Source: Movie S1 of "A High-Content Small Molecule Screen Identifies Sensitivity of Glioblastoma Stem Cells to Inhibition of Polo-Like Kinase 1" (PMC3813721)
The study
The authors grow human glioblastoma-derived neural stem (GNS) cells and genetically normal human foetal neural stem (NS) cells as adherent monolayers, add 160 small molecule kinase inhibitors (100 nM each) in 96-well plates, and compare the responses by live-cell imaging.

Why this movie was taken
It is an example of the image analysis used in the screen. A single field of unlabelled cells is seen in phase contrast (Incucyte), with coloured dots added by CellProfiler and CellProfiler Analyst to show how each detected object was classified: red, mitotic (rounded, bright halo, condensed chromosomes); blue, viable interphase cell; green, debris, dying cell or wrongly segmented cell process. The dots are software calls, not fluorescence, and may contain errors. Screen images were taken hourly over 3–6 days, including one before compound addition. The cell line, the treatment and the exact time span of this movie are not stated; there is no printed clock or scale bar.

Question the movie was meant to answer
Can software sort the objects in phase contrast images into these classes, and how do the numbers in each class change, if at all, over time?

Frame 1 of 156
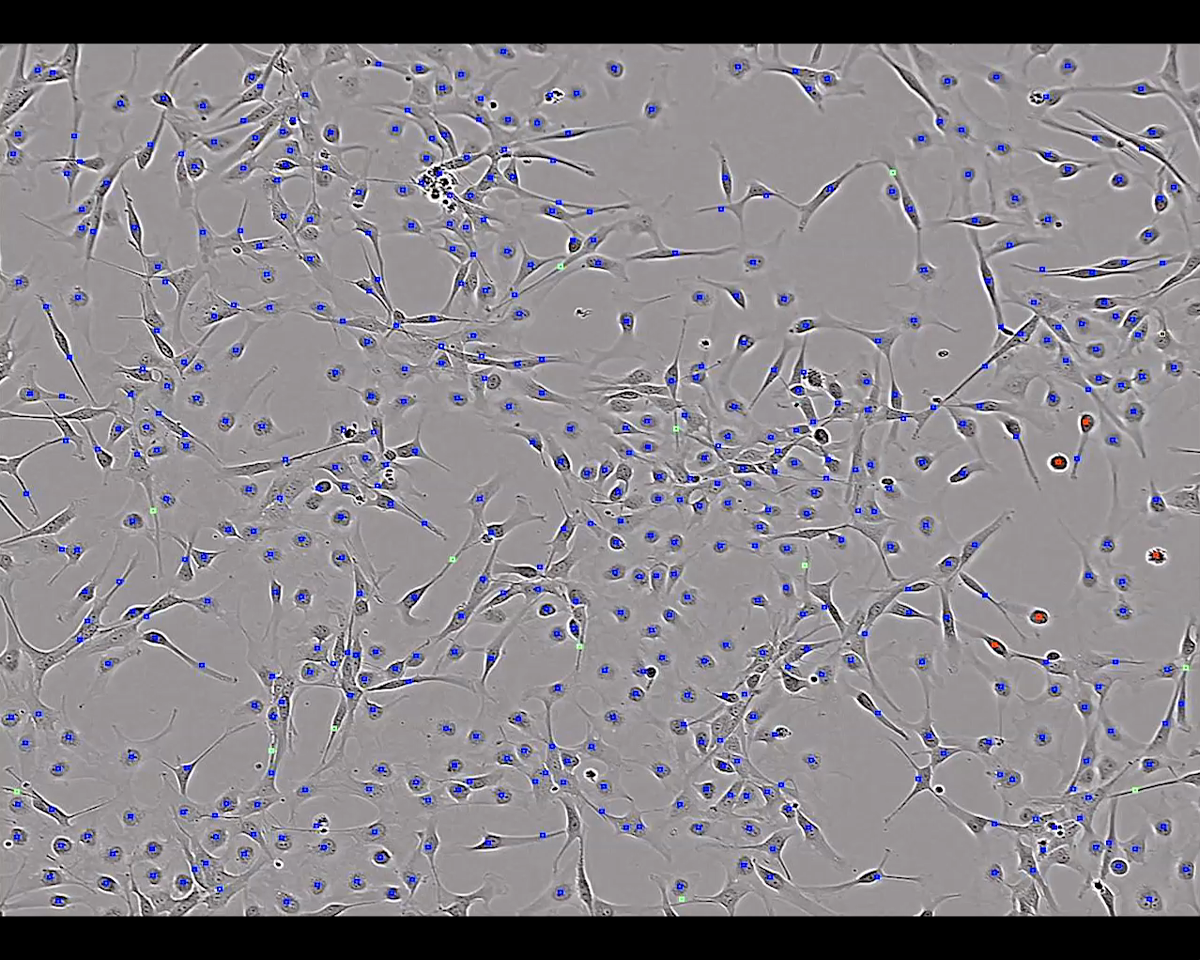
These are human neural stem cells, either glioblastoma-derived or normal foetal, growing as an attached monolayer. In such cultures, growth factors acting through receptor kinases usually keep cells self-renewing, while adhesion and the cytoskeleton let them spread, extend processes and migrate. At division a cell loosens its attachments, rounds up and condenses its chromosomes, which makes it compact and refractile in phase contrast; the daughters then flatten again. Because mitosis is brief, the mitotic fraction reflects both how often cells enter it and how long they stay. Kinase inhibitors could block entry, stall cells in mitosis, kill them or change their shape, though the treatment here is not stated.

At the start the population is healthy and subconfluent. Most cells are in interphase, either flat with a visible nucleus or spindle-shaped with long processes, and many gather in loose streams and clusters with open substrate between them. Only five objects are called mitotic. Two compact, haloed cells fit that well, but two others are still tapered, and one has a ragged outline more suggestive of blebbing death. Clumps of refractile bodies probably mark some background death, and several carry the viable-cell call. The debris-class calls fall mostly on thin processes, so they do not count deaths here.

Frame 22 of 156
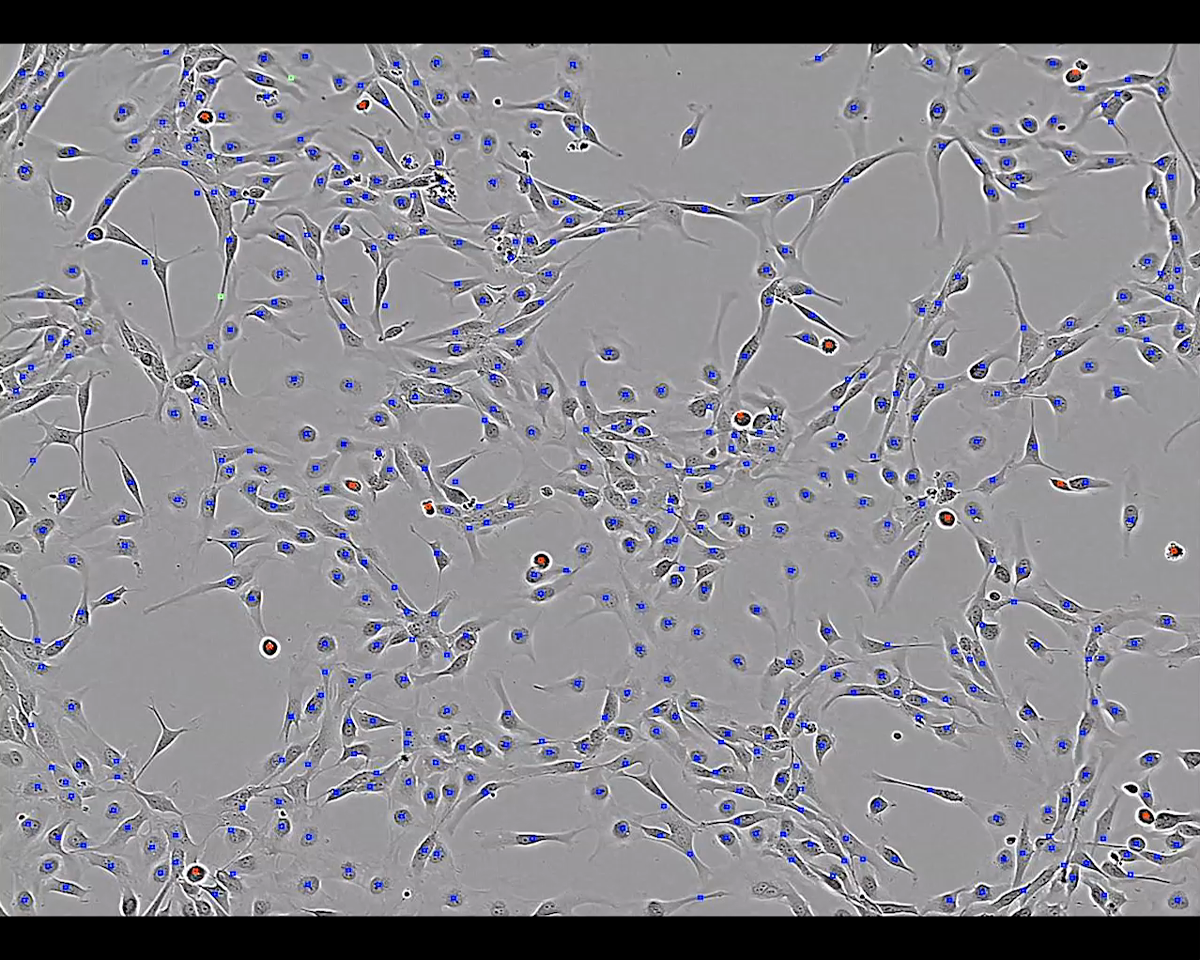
Rounded cells are becoming more common, as if more cells are entering mitosis or leaving it more slowly. Mitotic calls stay at four to seven until frame 13, jump to 18 at frame 16 and stand at 14 here; at least seven are compact, haloed cells. One beside the central stream has been round since frame 16, and in the left clearing an elongated cell retracts its ends and is round from frame 19. Each picture is held for three frames, so if pictures are hourly these cells have been round for only an hour or two. That is compatible with slightly slow mitosis, but a cluster of normal divisions or detachment before death could also raise the count, and the treatment is unknown.

The ragged object noted earlier keeps its mitotic call without dividing, and a spiky object beside another stream carries the call from frame 10 without changing, so both are probably dead or dying.

Interphase cells remain motile, sliding along one another into curved streams that border wider clearings. Probably cell–cell adhesion and guidance along neighbouring cells drive this, as viable calls stay near 515.

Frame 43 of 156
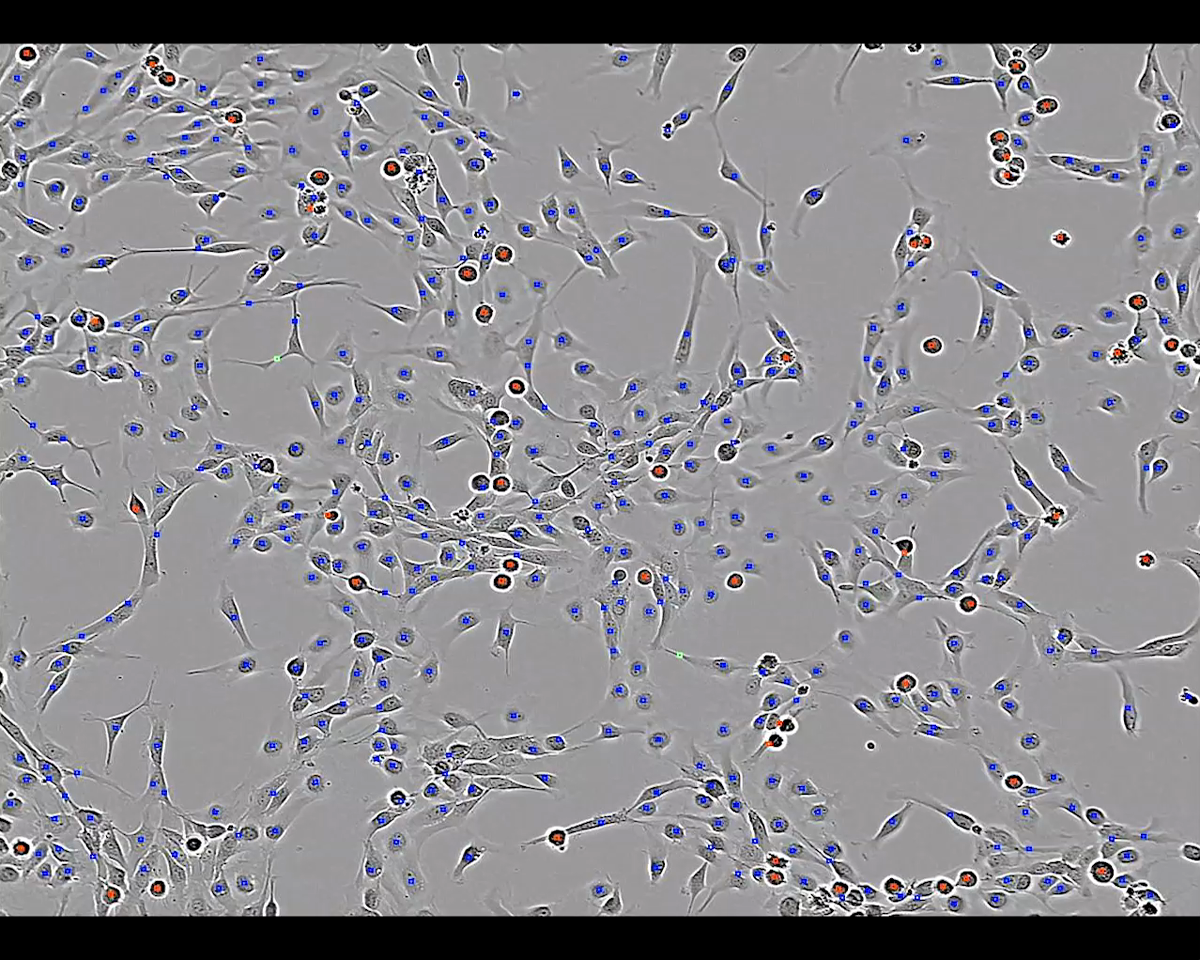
Cells now seem to be entering mitosis faster than they leave it. Mitotic calls hold at 13–18 until frame 33, then climb through 24 and 40 to roughly 50, and most are compact, haloed cells spread across the monolayer. Viable calls fall by about 40 over the same time, from roughly 515 to 475, as expected if spread cells move into the rounded state without yet adding daughters.

One cell beside the central stream stays round in place throughout. It has now been round in ten successive pictures, about nine hours if pictures are hourly, far longer than a normal division. This fits arrest at the spindle checkpoint, where unattached kinetochores keep the anaphase-promoting complex off, so cyclin B and securin persist. In other cells PLK1 inhibitors can arrest mitosis or block entry to it (PMC4742190), whereas an Aurora A inhibitor caused little prolonged arrest in glioma stem cells (PMC4085484); the treatment here is unknown. A surge of entry or detachment before death could add to the count.

The call is imperfect in both directions: some rounded cells are called viable, while two long-lived ragged objects, probably dead, stay mitotic.

Interphase cells still spread and rearrange their streams, so adhesion and motility have not failed generally.

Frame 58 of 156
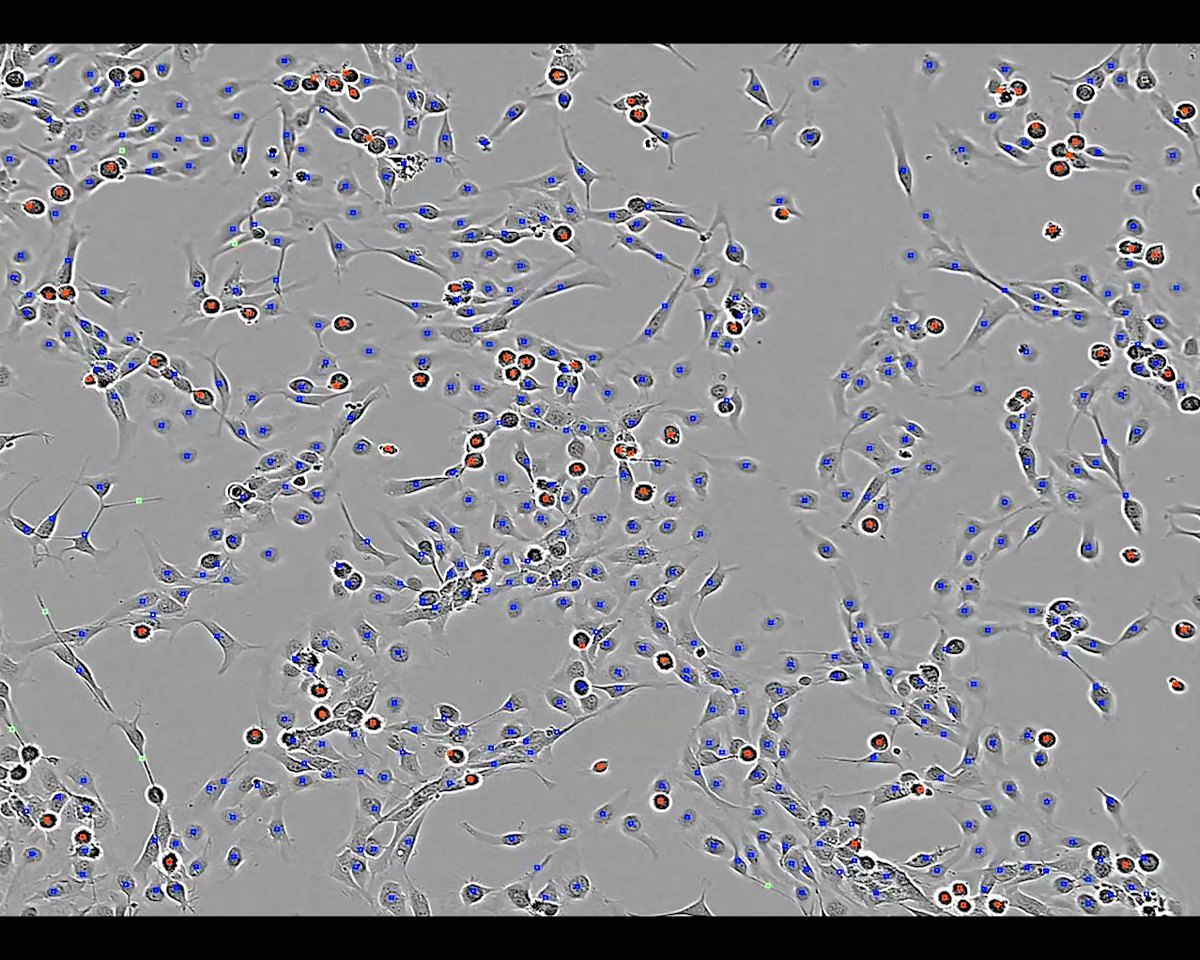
Cells keep accumulating in the rounded state, and some now appear to die from it. Mitotic calls climb from roughly 50 to about 80, mostly compact, haloed cells, while several similar cells are called viable. Groups of round cells near the upper right edge persist throughout, about five hours if pictures are hourly, so exit is still probably lagging behind entry, though individual cells are hard to track.

Above the central stream, one round cell gives way to a haloed pair by frame 52, which turns ragged and ends as a cluster of blebs without visibly flattening into daughters. This fits a failed or unfinished division followed by death, or two neighbours dying in arrest. In other cells MCL1, a short-lived survival protein, is degraded during prolonged mitosis and can act as a timer for death (PMC4868679).

Dying bodies often keep the mitotic call, including isolated, shrunken ones in the clearings, so the count overstates live arrest.

Most cells remain spread and motile, as expected if the block acts only when each cell reaches mitosis. Some adjacent round pairs could still be normal daughters.

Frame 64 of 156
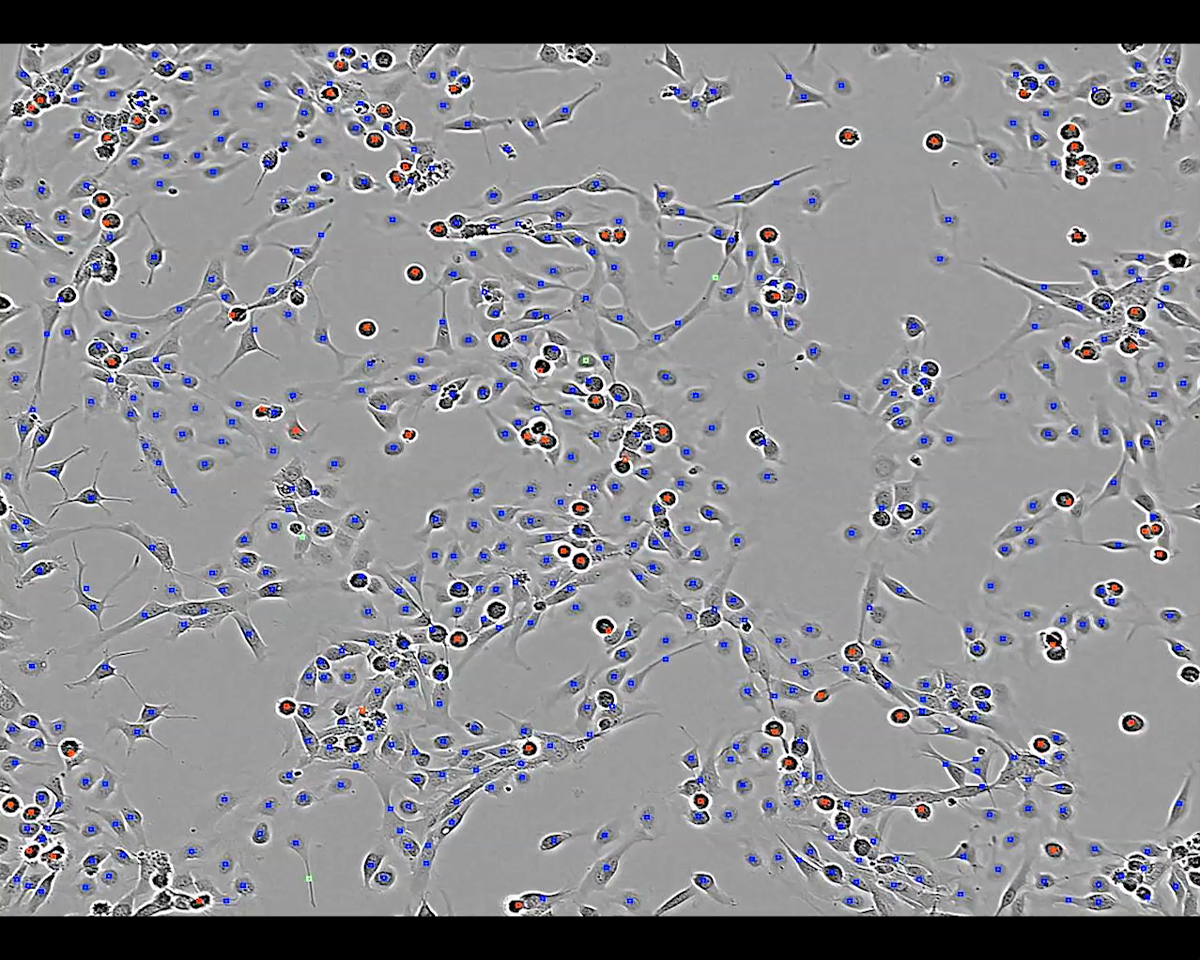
The rounded population now seems to be levelling off rather than still growing, probably because death or exit is beginning to balance entry. Mitotic calls stay near 75–80, within counting error, and several haloed cells are still called viable. Viable calls rise from about 485 to 550, which suggests that cells are dividing or re-spreading, although blebs called viable inflate the number.

One cell in the clearing above the central cluster and another at the edge of the lower clearing stay compact and round in all three pictures. If pictures are hourly that is only about two hours, so it hints at slow exit but does not show arrest.

Left of the central cluster, a rounded cell probably breaks into blebs by the end without visible daughters, as expected if caspases cut cytoskeletal proteins while actomyosin still contracts. Those blebs carry the viable call, and the bleb cluster noted earlier has changed from mitotic to viable. A flat mitotic count can therefore hide cells moving from rounding into death.

Spread cells still extend processes and reshape the streams, so this is not general toxicity.

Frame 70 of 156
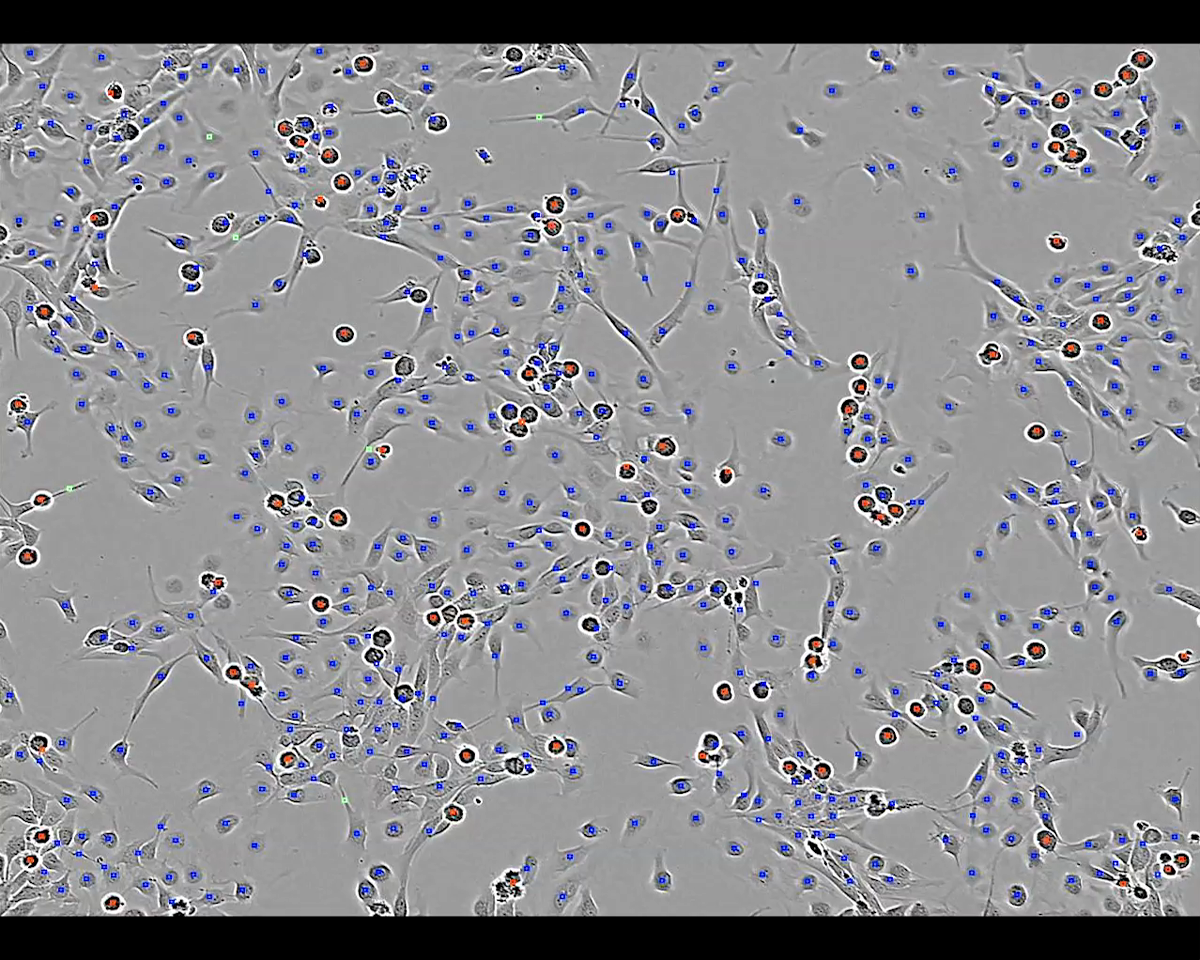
Rounded cells now clearly meet different fates, which keeps the population at a plateau: some divide, some stay held and some die. In the upper clearing and the lower right clearing, two isolated round cells each become a tight pair of haloed bodies by frame 67 and flat cells by frame 70. These are completed divisions: the checkpoint was satisfied, cyclin B and securin were destroyed, the daughters separated and adhesion re-formed. Both parents were round in only one or two pictures, so any block is not general and ordinary divisions contribute to the count.

Mitotic calls remain near 75–80. The two long-lived round cells noted earlier, above the central cluster and at the lower clearing, are still compact, about four hours on if pictures are hourly. That strengthens the case for delayed exit in them, although the second now carries the viable call.

Near the upper right edge, a round cell becomes a cluster of blebs without visible daughters, again called viable. Spread cells keep remodelling their streams without obvious loss.

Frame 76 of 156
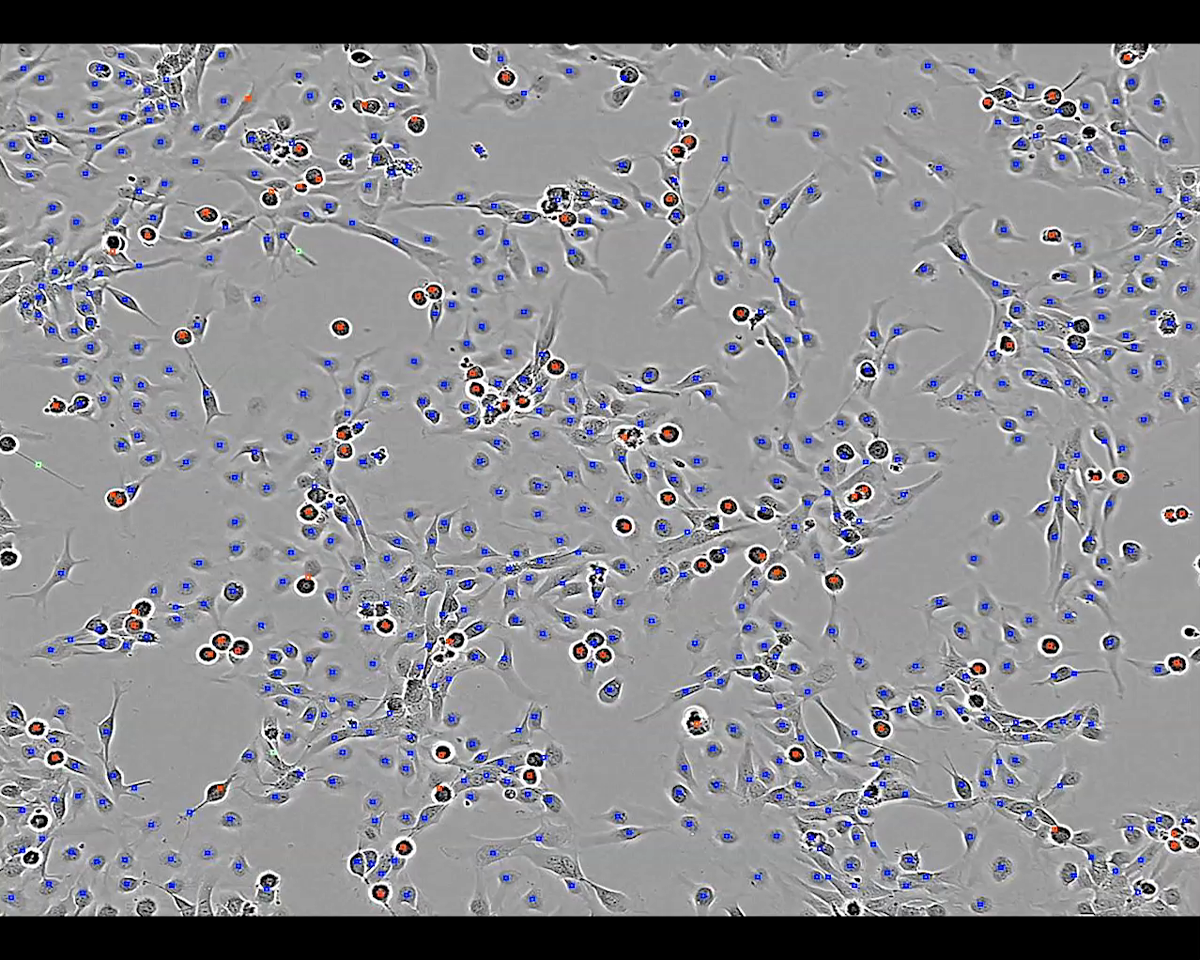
Rounded cells are still dividing their fate between death, release and long arrest, so turnover can be rapid while the total barely changes. Mitotic calls stay near 80, while viable calls rise from about 555 to 605. Above the centre of the monolayer, one of two neighbouring round cells becomes ragged by midway and then blebs, while its partner stays compact. Part of a round group in the upper left also ends as blebs, probably through caspase-driven breakdown with actomyosin still contracting, and some of these bodies keep the mitotic call.

Right of centre, a column of four round cells is reduced to about one by midway, with flatter cells in its place and no obvious blebs. This supports mitotic exit and re-adhesion.

The round cell in the upper clearing persists, now about six hours if pictures are hourly, which suggests arrest or failure to re-attach. At the lower clearing, the other long-lived cell can no longer be told apart: two compact or granular cells occupy the site midway and three compact ones at the end. They could be daughters that have not flattened or newly rounded neighbours.

